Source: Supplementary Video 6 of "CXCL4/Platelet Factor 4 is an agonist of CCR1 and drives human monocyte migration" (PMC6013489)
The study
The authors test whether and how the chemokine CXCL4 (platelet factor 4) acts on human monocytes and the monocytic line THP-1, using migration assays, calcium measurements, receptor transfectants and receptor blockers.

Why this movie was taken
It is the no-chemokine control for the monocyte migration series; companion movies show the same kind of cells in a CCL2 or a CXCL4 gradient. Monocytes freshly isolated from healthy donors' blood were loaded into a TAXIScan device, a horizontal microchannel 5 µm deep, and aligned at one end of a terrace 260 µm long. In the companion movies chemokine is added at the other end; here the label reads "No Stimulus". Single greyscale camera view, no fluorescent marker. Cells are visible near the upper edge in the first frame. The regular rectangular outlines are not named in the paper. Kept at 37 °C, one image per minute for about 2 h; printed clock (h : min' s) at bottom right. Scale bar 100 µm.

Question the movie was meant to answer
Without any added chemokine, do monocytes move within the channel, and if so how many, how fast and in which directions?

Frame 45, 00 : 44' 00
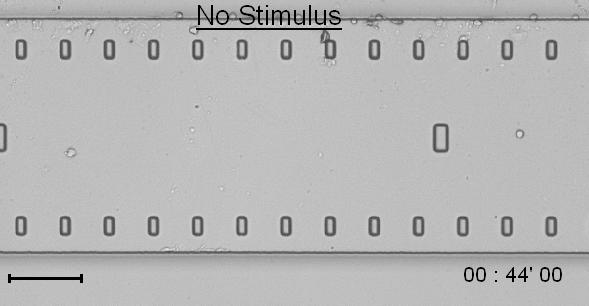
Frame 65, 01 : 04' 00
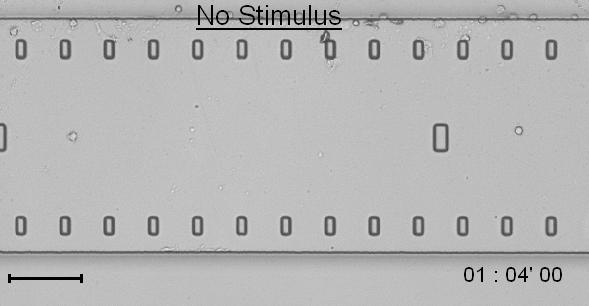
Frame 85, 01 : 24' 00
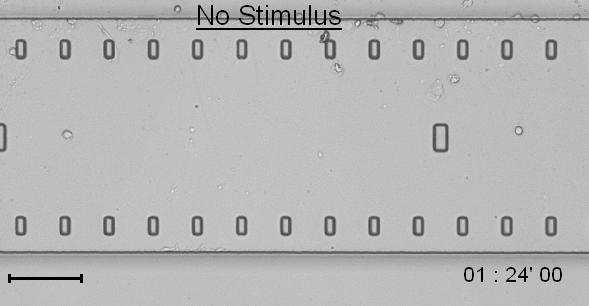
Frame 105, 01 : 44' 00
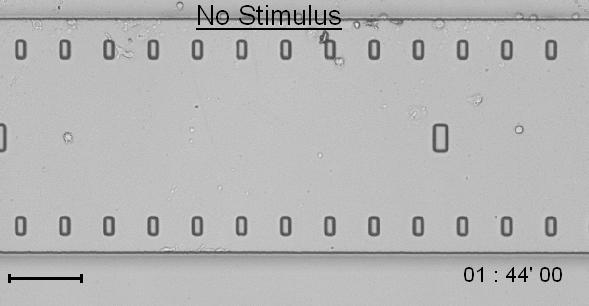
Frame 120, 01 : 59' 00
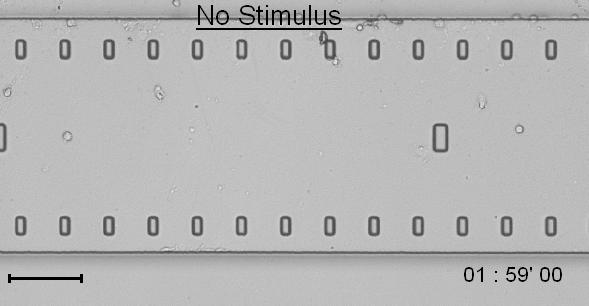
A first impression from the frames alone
Two touching monocytes appear to exchange shape states during contact. Seen: at frames 82-89 the deeper cell is broad and faint and its partner compact, and at 86-89 their margins meet. By frame 92 the deeper position holds the compact cell and the other the broad, faint one, with both positions changed only modestly. They then separate. Two readings remain: each cell switched state reciprocally on contact (one contracts as the other spreads), or the cells crossed and exchanged places, needing roughly 10 µm per minute, which is within the bursts seen here. The first would be a contact-triggered response; the second would mean the notes swap identities after 01:28. Either matters for the claim of contact repulsion.

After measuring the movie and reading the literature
Touching monocytes swap shapes, not places
Two human monocytes that brushed against each other traded a flat shape for a compact one without changing places, but the same two cells made six other such trades while apart, so the touch is probably a coincidence.

What could not be tested comes first: there is one contact in this movie and no dye or cytoskeletal marker, so a contact response cannot be excluded. The timing tests that could be run did not favour it.

The observation is real. The left, deeper monocyte is flat and faint while its right-hand partner is compact, their edges meet at frames 86-90, and by frame 92 the left is compact and the right flat. Drift, focus and duplicated frames do not explain it.

The cells did not cross. In each of nine frames (85-93) keeping identities costs 3.7-14.6 um of summed movement and swapping 40.9-67.1 um, so tracks through this event can be trusted.

Each cell did change state, but the link to contact is weak. The changes are a minute apart, with both cells compact at 91, and the right cell is compact again at 94. Over frames 77-117 the pair reversed which of them was compact seven times: once at contact, twice before it with 25-28 um between centres, and four times afterwards at 58-95 um. Large texture changes occurred in 3 of 12 cell-minutes in contact against 10 of 68 outside (p=0.30). In the CXCL4 movie, 10 of 13 strictly isolated cells made such changes, 75 in 276 cell-minutes, against 15 in 50 for two close pairs.

Some counts point the other way. The left cell jumped in 3 of 6 contact minutes; jumps fell to 5 of 50 after separation; automatically tracked isolated cells in this unstimulated movie jumped in only 4 of 38, and CCL2 cells in 17 of 517. The switching is thus counted in this pair and in one CXCL4 movie, not in monocytes generally. Its mechanism is untested.

A weak lead is that three hand-followed close pairs, one chosen for its exchange, tend to be in opposite states (r -0.49, -0.77, -0.37); composited unrelated cells were as negative in 0.016, 0.018 and 0.082 of detrended windows. Against it, only one of three holds in differenced series, contact frames alone give +0.20, and automatically tracked close pairs give +0.06 and +0.14. I put it at 7%.

The paper reports numbers, speed, direction and distance, not contacts or shape switching. The nearest known result opened is spontaneous compact-flat switching in mutant Dictyostelium; colliding fly hemocytes instead retract together. What is left as new is descriptive. The file listed as Video 5 is this same movie.

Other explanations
1. Crossing/identity swap (<2%): 0 of 9 frames (85-93) favour a swap; 40.9-67.1 um against 3.7-14.6 um kept.
2. Contact-triggered reciprocal response (about 8%). For: L contracts as contact ends, with a tail at 91. Against: 6 of 7 exchanges away from contact, one-minute lag, R reverses by 94, no significant excess of jumps. Not excluded, because n=1 contact.
3. Close neighbours take opposite states without needing touch (about 8%). For: texture r -0.49 (main, 77-98), -0.77 and -0.37 (2 CXCL4 pairs); unrelated cells composited at the same spacing were as negative in 0.016, 0.000, 0.146 of windows raw and 0.016, 0.018, 0.082 detrended. Against: three pairs, one picked for its exchange; only 1 of 3 significant in differenced series (0.21, 0.04, 0.38); contact frames alone r +0.20 (n=6); two automatically tracked CXCL4 pairs under 40 px mean r +0.06 and 11 CCL2 pairs +0.14; 4 of 7 exchanges at 58-95 um.
4. Focus, drift or compression (<2%): neighbour changes in the opposite sense while pillars are steady.

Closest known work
Nearest: PMC9563996 (opened): NF1-deficient Dictyostelium cells switch repeatedly and spontaneously between a compact amoeboid and a flattened fan-shaped state. Same: reversible flat/compact switching in single cells. Differs: organism, mutant, longer-lived fan state, actin marker.
PMC4398973 (opened): colliding Drosophila hemocytes retract lamellae simultaneously, 2-3 times faster than free cells. Same: two macrophage-like cells meet and part. Differs: both retract together; here opposite changes a minute apart, most of them away from contact.
PMC11068741 (opened): confined THP-1 monocytic cells move amoeboidly with blebs and rear contraction. Same: confinement and cell type; flat/compact switching not found in passages read.
PMC4328143 (opened): contractility fluctuations trigger a stochastic switch to stable-bleb motility in zebrafish progenitors; possible mechanism only.
PMC5614560, PMC8321020: seen in search lists, not opened.
Left as new: only the description of minute-scale flat/compact switching in these primary monocytes in a 5-um gap.

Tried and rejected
Crossing (0 of 9 frames). Excess of jumps at contact (not significant at any of three thresholds). Focus/drift. Circular shifts of L/R texture looked strong (0 of 36) but AR(1) surrogates gave p=0.017 for all frames, 0.013 for 77-98, 0.015 without contact frames and 0.19 for 99-117. A first isolated count in CXCL4, 103/403, ignored untracked neighbours; the strict recount is 75/276. Near-cell count in CXCL4 tracks (1/2) was uninformative because touching cells merge; CCL2 near 0/66, but its lighting differs. Pooled Fisher values for the three pairs (0.0003 raw, 0.0025 detrended, 0.073 differenced) are not used as evidence because one pair was selected and windows overlap.

